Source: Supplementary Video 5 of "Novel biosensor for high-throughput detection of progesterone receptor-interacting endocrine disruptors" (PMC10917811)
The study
The authors build a cell line from Hepa1 Tet-off hepatoma cells to detect chemicals that bind the progesterone receptor (PR). It expresses GFP-GR-PR, a GFP-tagged chimera of the glucocorticoid receptor N-terminus and the PR ligand-binding domain. The assay measures GFP signal in the nucleus relative to the cytoplasm.

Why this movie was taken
It is the vehicle control (0.1% ethanol, no hormone) for live time-lapses of cells given 100 nM progesterone or RU-486. Single panel, two channels overlaid: green is GFP-GR-PR; orange is mCherry-NF1, a constitutive nuclear marker used to segment nuclei. Automated spinning-disk confocal, single plane, 37 °C. The legend states 10-min intervals for 2 h, but the file has 72 frames, more than that implies, so the real time per frame is unsure. No clock or scale bar visible in the frames shown. Identification is from file order and the two colours.

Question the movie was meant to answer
Where is GFP-GR-PR in the cells during vehicle treatment, and does its distribution between nucleus and cytoplasm change over time?

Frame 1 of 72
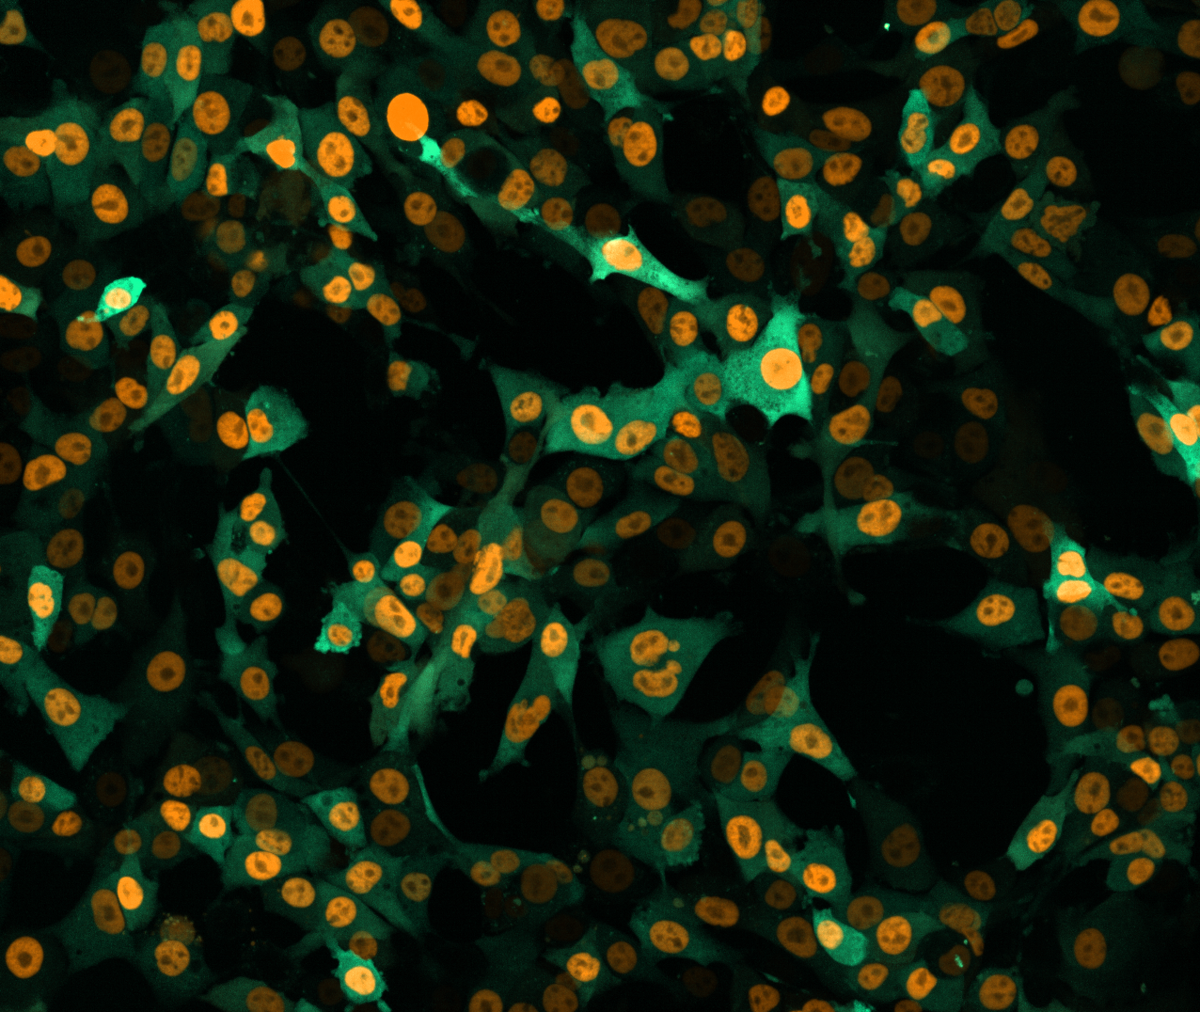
These Hepa1 hepatoma cells carry a hormone-operated switch: GFP-GR-PR, in which the PR ligand-binding domain senses the steroid and the GR portion gives the chimera GR-like trafficking. In other cells, unliganded GR sits in the cytoplasm bound to heat-shock proteins and immunophilins, and hormone releases it into the nucleus (PMC3515810), so the chimera probably works the same way. With only ethanol and no hormone, this movie asks whether the receptor stays put without an added ligand, against which progesterone or RU-486 can be judged.

The receptor now looks unactivated. GFP-GR-PR spreads diffusely through cell bodies and into thin processes, and its signal in nuclei is only about 0.6 of that in the cytoplasm beside them. Exclusion is not complete: the receptor is stronger in nucleoplasm than in nucleoli, which shows as the dark gaps left by mCherry-NF1, so some of it is probably truly nuclear. The pale nuclei of the highest expressers mostly reflect more receptor per cell, since their nucleus-to-cytoplasm ratio is little higher than that of dim cells.

Receptor level varies widely between neighbours, probably through uneven transgene expression, which is why the assay uses a ratio. The cells form a patchy layer of spread and elongated cells around open gaps, and some have paired or lobed nuclei, as is common in hepatoma lines.

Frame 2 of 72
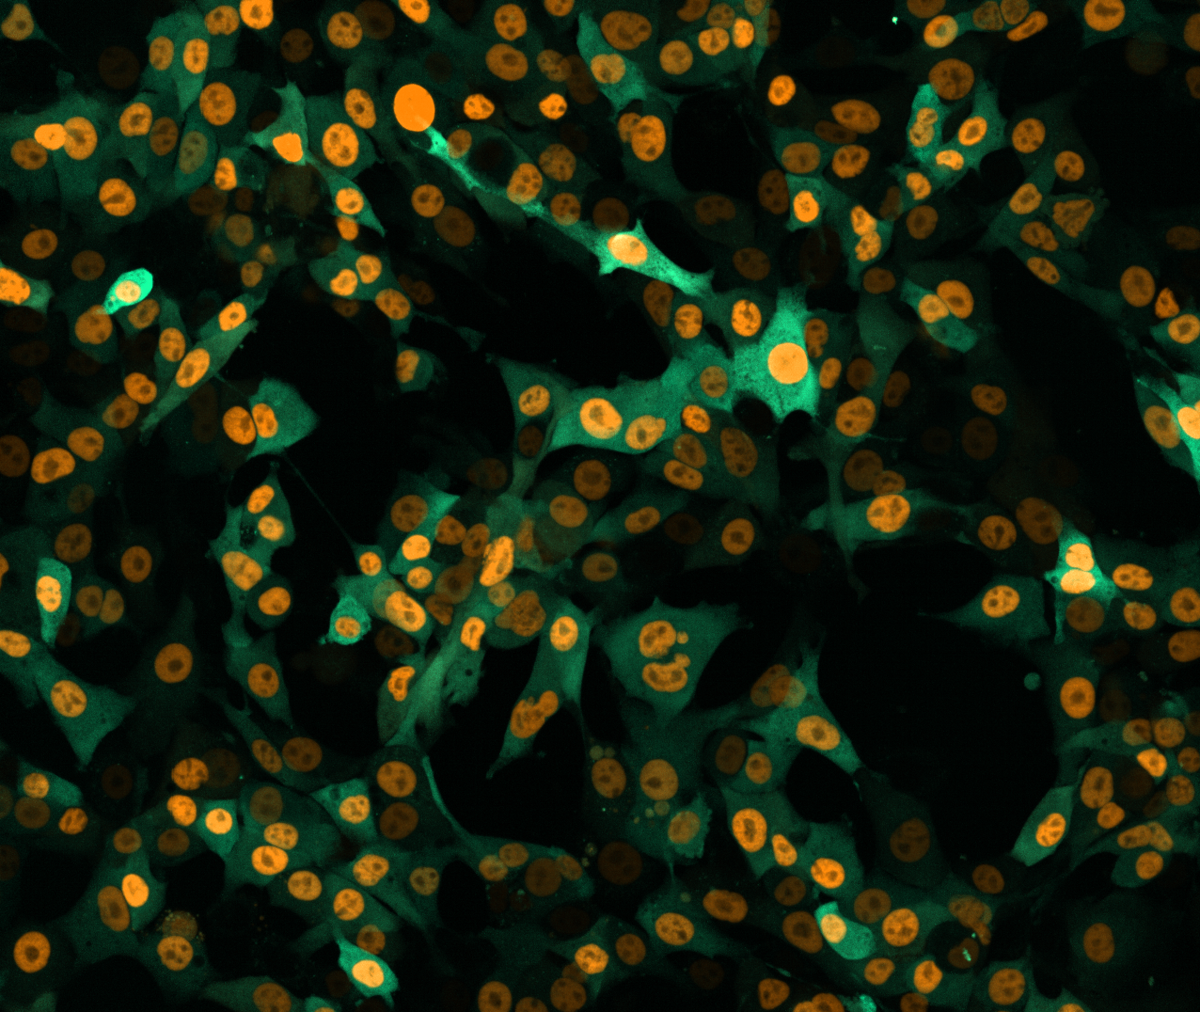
The receptor stays where it was: GFP-GR-PR remains diffuse through cell bodies and processes, with no new nuclear accumulation in either dim or bright cells. This fits most of the chimera still being held in its unliganded, chaperone-bound form, although one interval of unsure length is too short to show long-term stability, and a steady distribution could also hide balanced import and export.

What does change is the cell edge. The very bright cell in the left part of the layer loses its angular outline and becomes a smoother oval, with small dark, vacuole-like spots at its narrow end. A bright, ruffled cell near the centre-left also draws in its fringe and becomes more compact. Both changes probably reflect ordinary actin-driven protrusion and retraction, independent of the receptor. The long, thin strand bridging a gap persists, so those neighbours remain linked. The layer's common displacement is stage drift rather than collective migration.

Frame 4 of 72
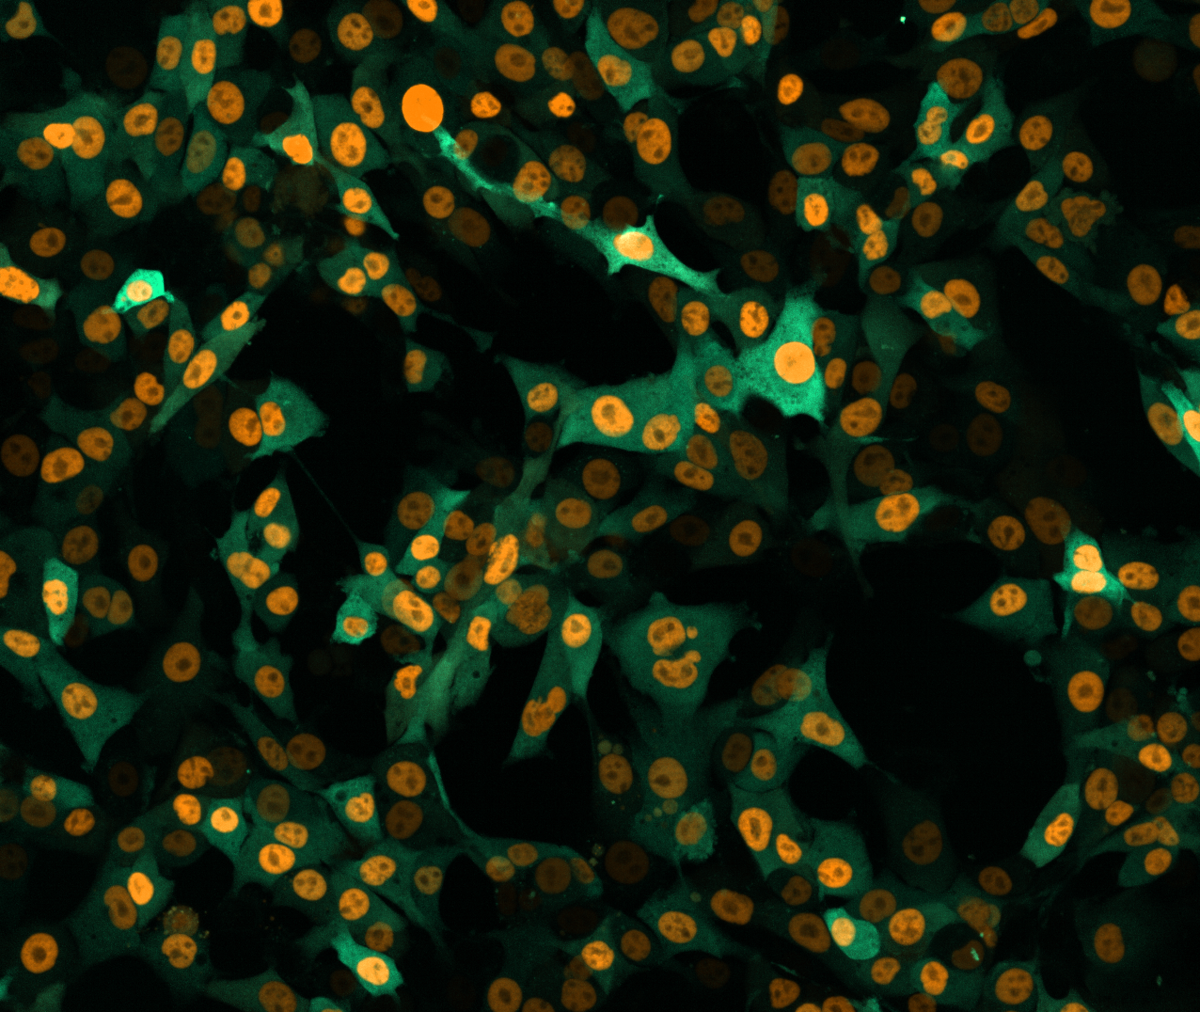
GFP-GR-PR is still held in its resting distribution while the cells carrying it keep remodelling. The receptor fills cell bodies and processes diffusely, with no new shift into mCherry-NF1-marked nuclei. The very bright cell on the left makes this clearest: its outline changes markedly, yet its nucleus stays dimmer in receptor than its cytoplasm, so shape change alone is not visibly moving receptor across the nuclear envelope.

That cell first broadens from its smooth oval, then pushes out pointed corners, including one on the side facing away from its narrow end. The dark vacuole-like spots stay in the narrow end while the rest of the cell becomes angular, so they are probably lasting vesicles or vacuoles rather than part of the reshaping. Re-extension argues that the earlier smoothing was a reversible retraction, not rounding toward mitosis or death. Cycles of actin protrusion, contractility and adhesion turnover probably drive it. The thin intercellular strand still holds.

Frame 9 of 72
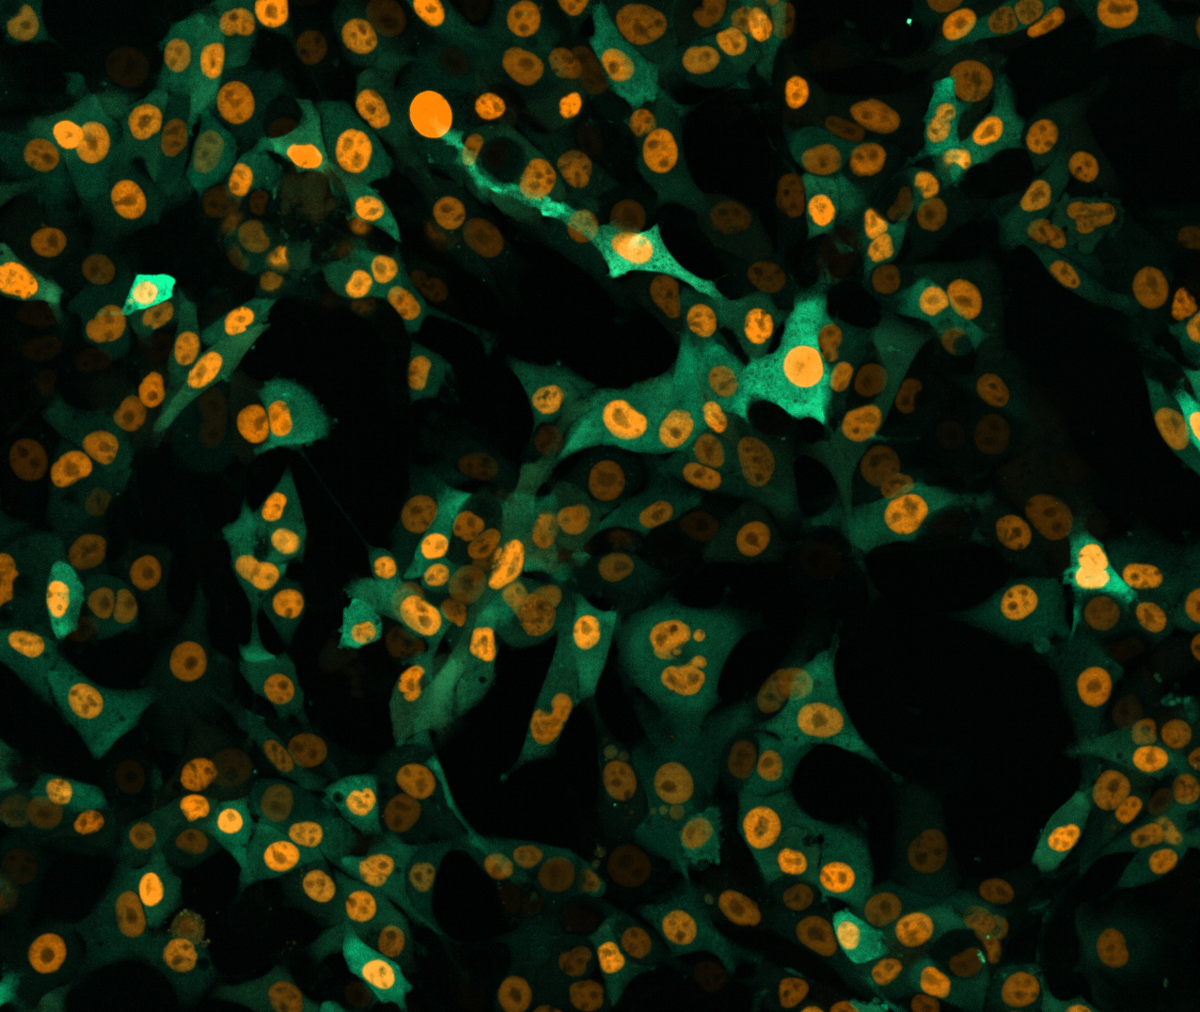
The chimera remains in its unstimulated distribution: GFP-GR-PR still fills cell bodies and processes, and no general rise over mCherry-NF1-marked nuclei appears. The ethanol vehicle is therefore not visibly triggering import, though a small ratio change could escape this overlay. The bright elongated cell in the upper centre shows a pale patch over one side of its nucleus. Because the patch is one-sided and was already suggested earlier, receptor-rich cytoplasm overlapping the nucleus probably explains it better than hormone-like nuclear entry.

The cells meanwhile keep adjusting their adhesions and tension. The large bright cell near the centre draws its sides inward between anchored corners, while the cell with lobed nuclei loses its sharp side corner and becomes rounder. Small mCherry-NF1-positive bodies persist beside those nuclei, probably micronuclei left by an earlier faulty division. In the bright cell at the right, two nuclei or lobes shift into closer overlap as the cell narrows, a rearrangement rather than evidence of division or fusion.

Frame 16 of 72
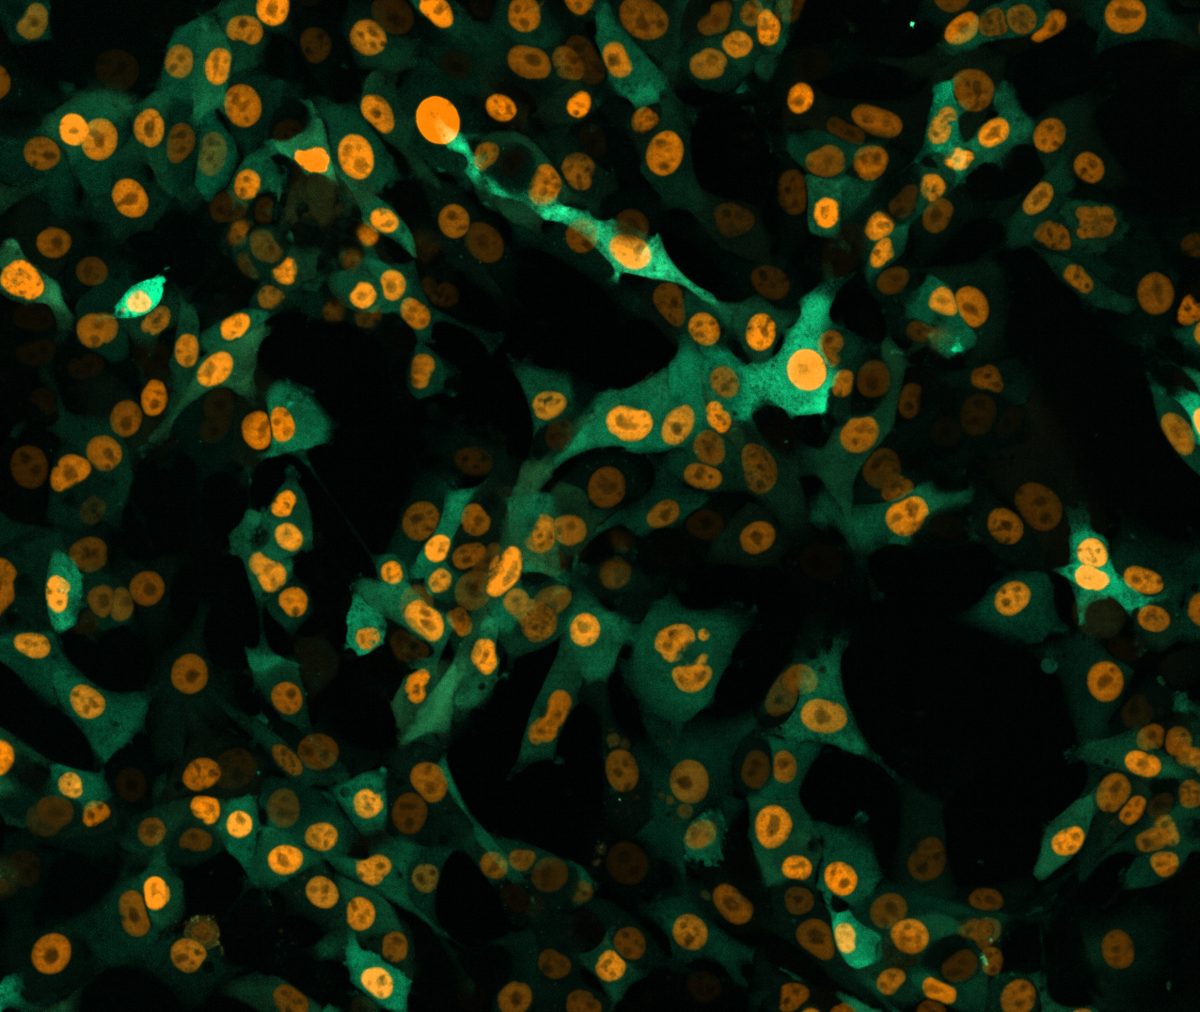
GFP-GR-PR still shows no coordinated entry into nuclei, so the resting distribution persists while the cells change shape. The bright elongated cell in the upper centre provides a useful check: its body becomes slimmer, and the pale patch shrinks toward one edge of its nucleus. This strengthens the earlier reading of overlying receptor-rich cytoplasm, since sustained import should spread through the nucleoplasm.

The very bright cell on the left trades its angular outline for a pointed spindle, so it is again redistributing its adhesions and contractile tension, with no obvious nuclear gain of receptor. In the bright cell at the right, the overlapping mCherry-NF1 bodies now resolve into two nuclei with distinct internal dark gaps. Their earlier closeness was therefore temporary, fitting a binucleate cell or two stacked cells; neither mitosis nor fusion is seen. The central cell with lobed nuclei also brings its nuclear masses closer together, probably through cytoskeletal forces as its outline becomes more angular.

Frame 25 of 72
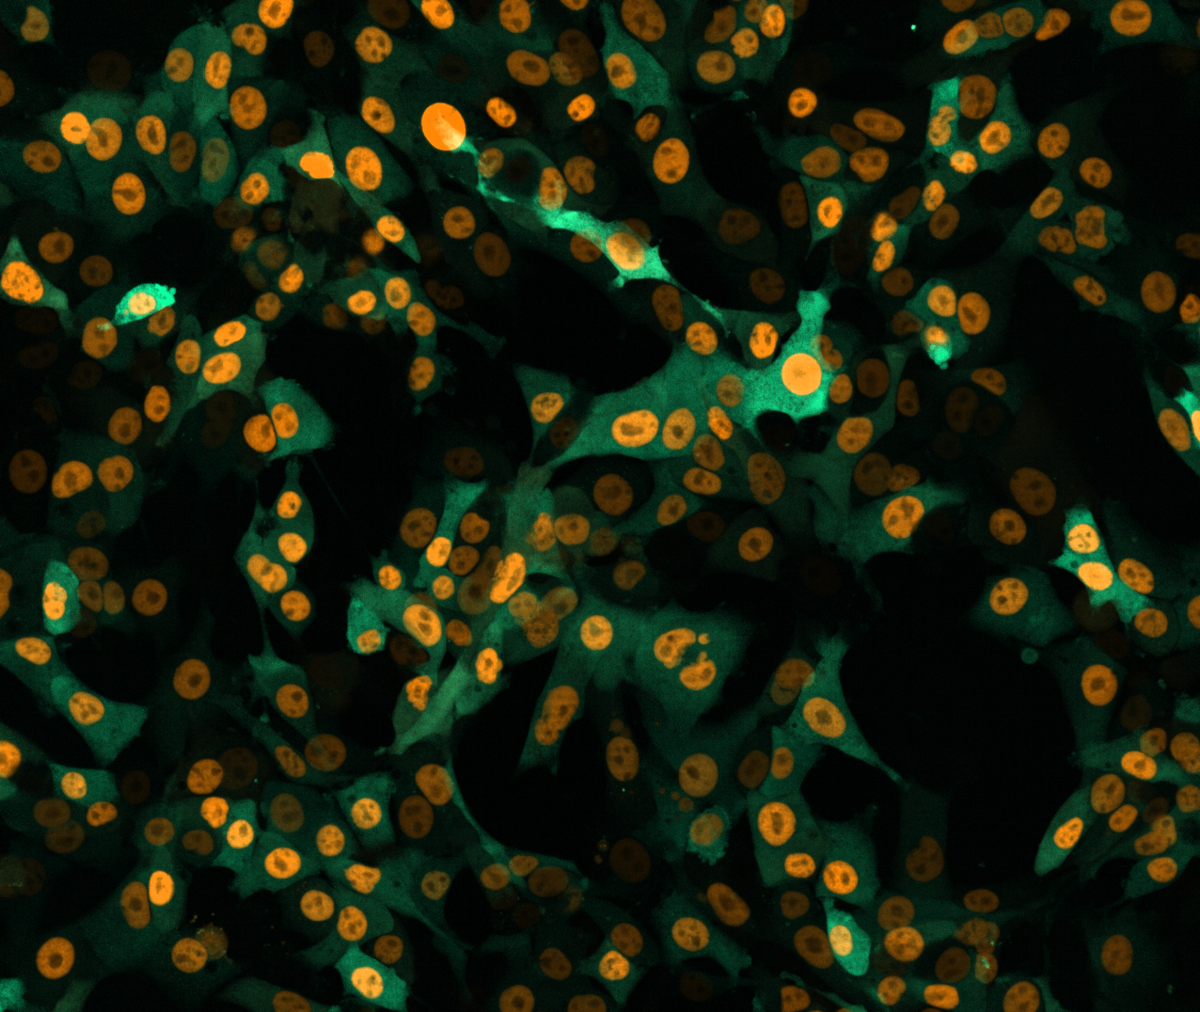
The receptor remains in its resting distribution: GFP-GR-PR still fills cytoplasm and processes, with no layer-wide rise over mCherry-NF1-marked nuclei. The bright elongated cell in the upper centre has now lost the receptor-rich cap over its nucleus, which holds about half as much receptor signal as its cytoplasm. A dim neighbour's nucleus slides across part of it, so the two-toned look comes from stacked cells rather than from import.

That cell's long processes thin to narrow strands while bright receptor-filled material remains around the nucleus. This suggests actomyosin contraction and weakening lateral adhesions. At its far end, however, the process tip spreads over a neighbour's large uniform nucleus, where it makes a growing pale patch. The large bright star-shaped cell near the centre likewise narrows its upper arm, which ends in a small knob.

On the left, the very bright cell trades its spindle for a blunter, ruffled end, so protrusion has resumed. At the right, the two nuclei move farther apart as the surrounding cytoplasm lengthens, without visible mitosis. Right of centre, a cluster of bright, receptor-filled blebs appears beside a pair of nuclei, followed by a blurred nucleus, so another cell is probably climbing into the optical plane there.

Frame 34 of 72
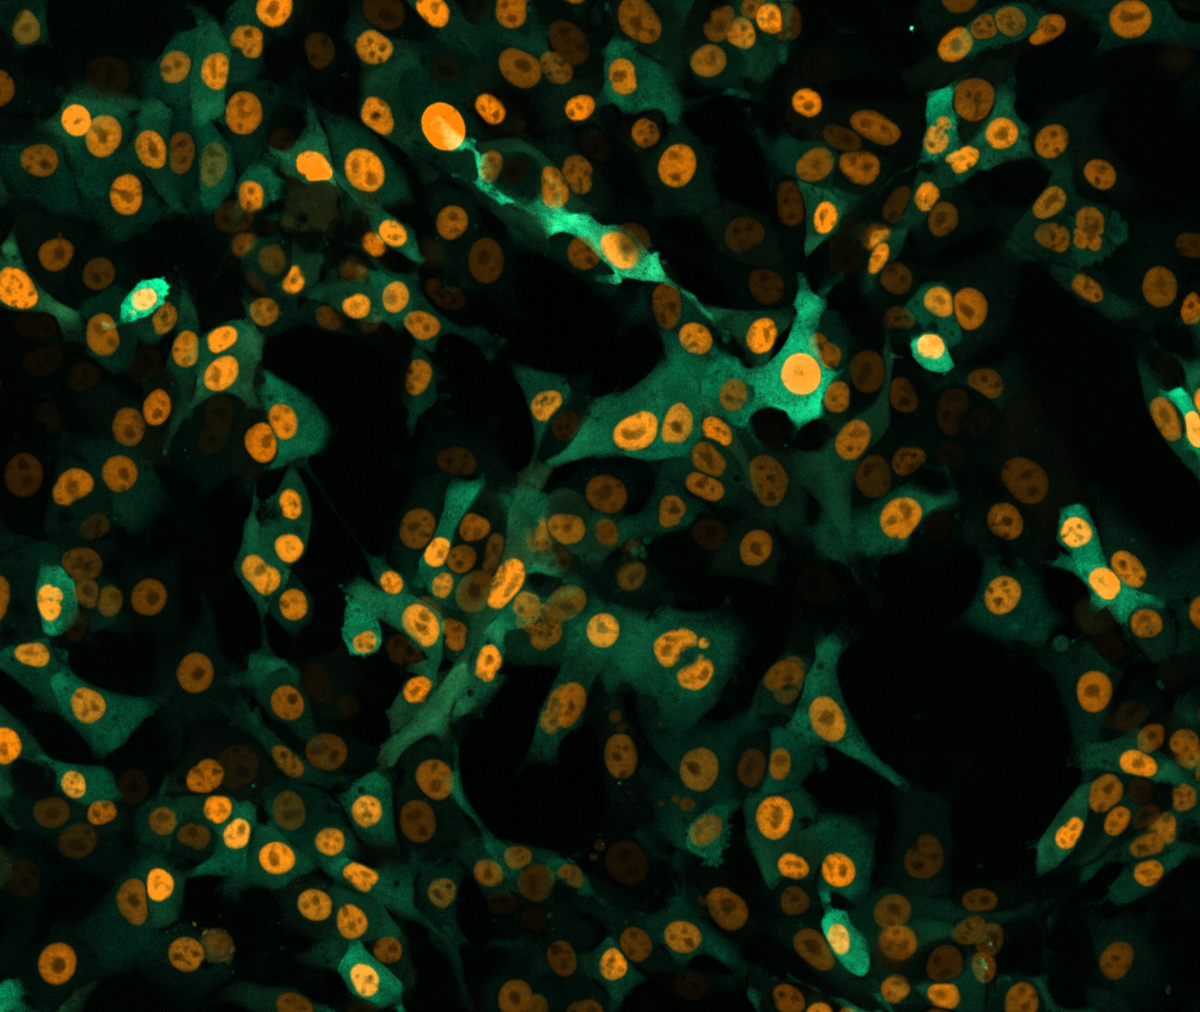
GFP-GR-PR remains in its resting distribution across the layer, so vehicle still triggers no coordinated nuclear import. The main event is local: the small, bright cell right of centre, beside a pair of nuclei, completes its move into the optical plane. Receptor-filled blebs led the way, the blurred nucleus behind them sharpened, and the blebs then gave way to a smooth outline. That order fits a rounded, blebbing cell moving into focus and settling among its neighbours. It does not show a nucleus condensing, and there is no fragmentation. Its nucleus is still no brighter in receptor than its cytoplasm, so it gives no evidence of activation.

The star-shaped high expresser near the centre draws its upper arm into a taper, losing the knob, while its underside forms a point between two open gaps. It is probably shifting tension between adhesions. Toward the upper right, a nucleus that was irregular and notched from the start becomes more deeply lobed while its receptor-containing cytoplasm blebs around it; cytoskeletal forces may be deforming it, and its cell does not divide. The two nuclei in the bright right-hand cell separate further.

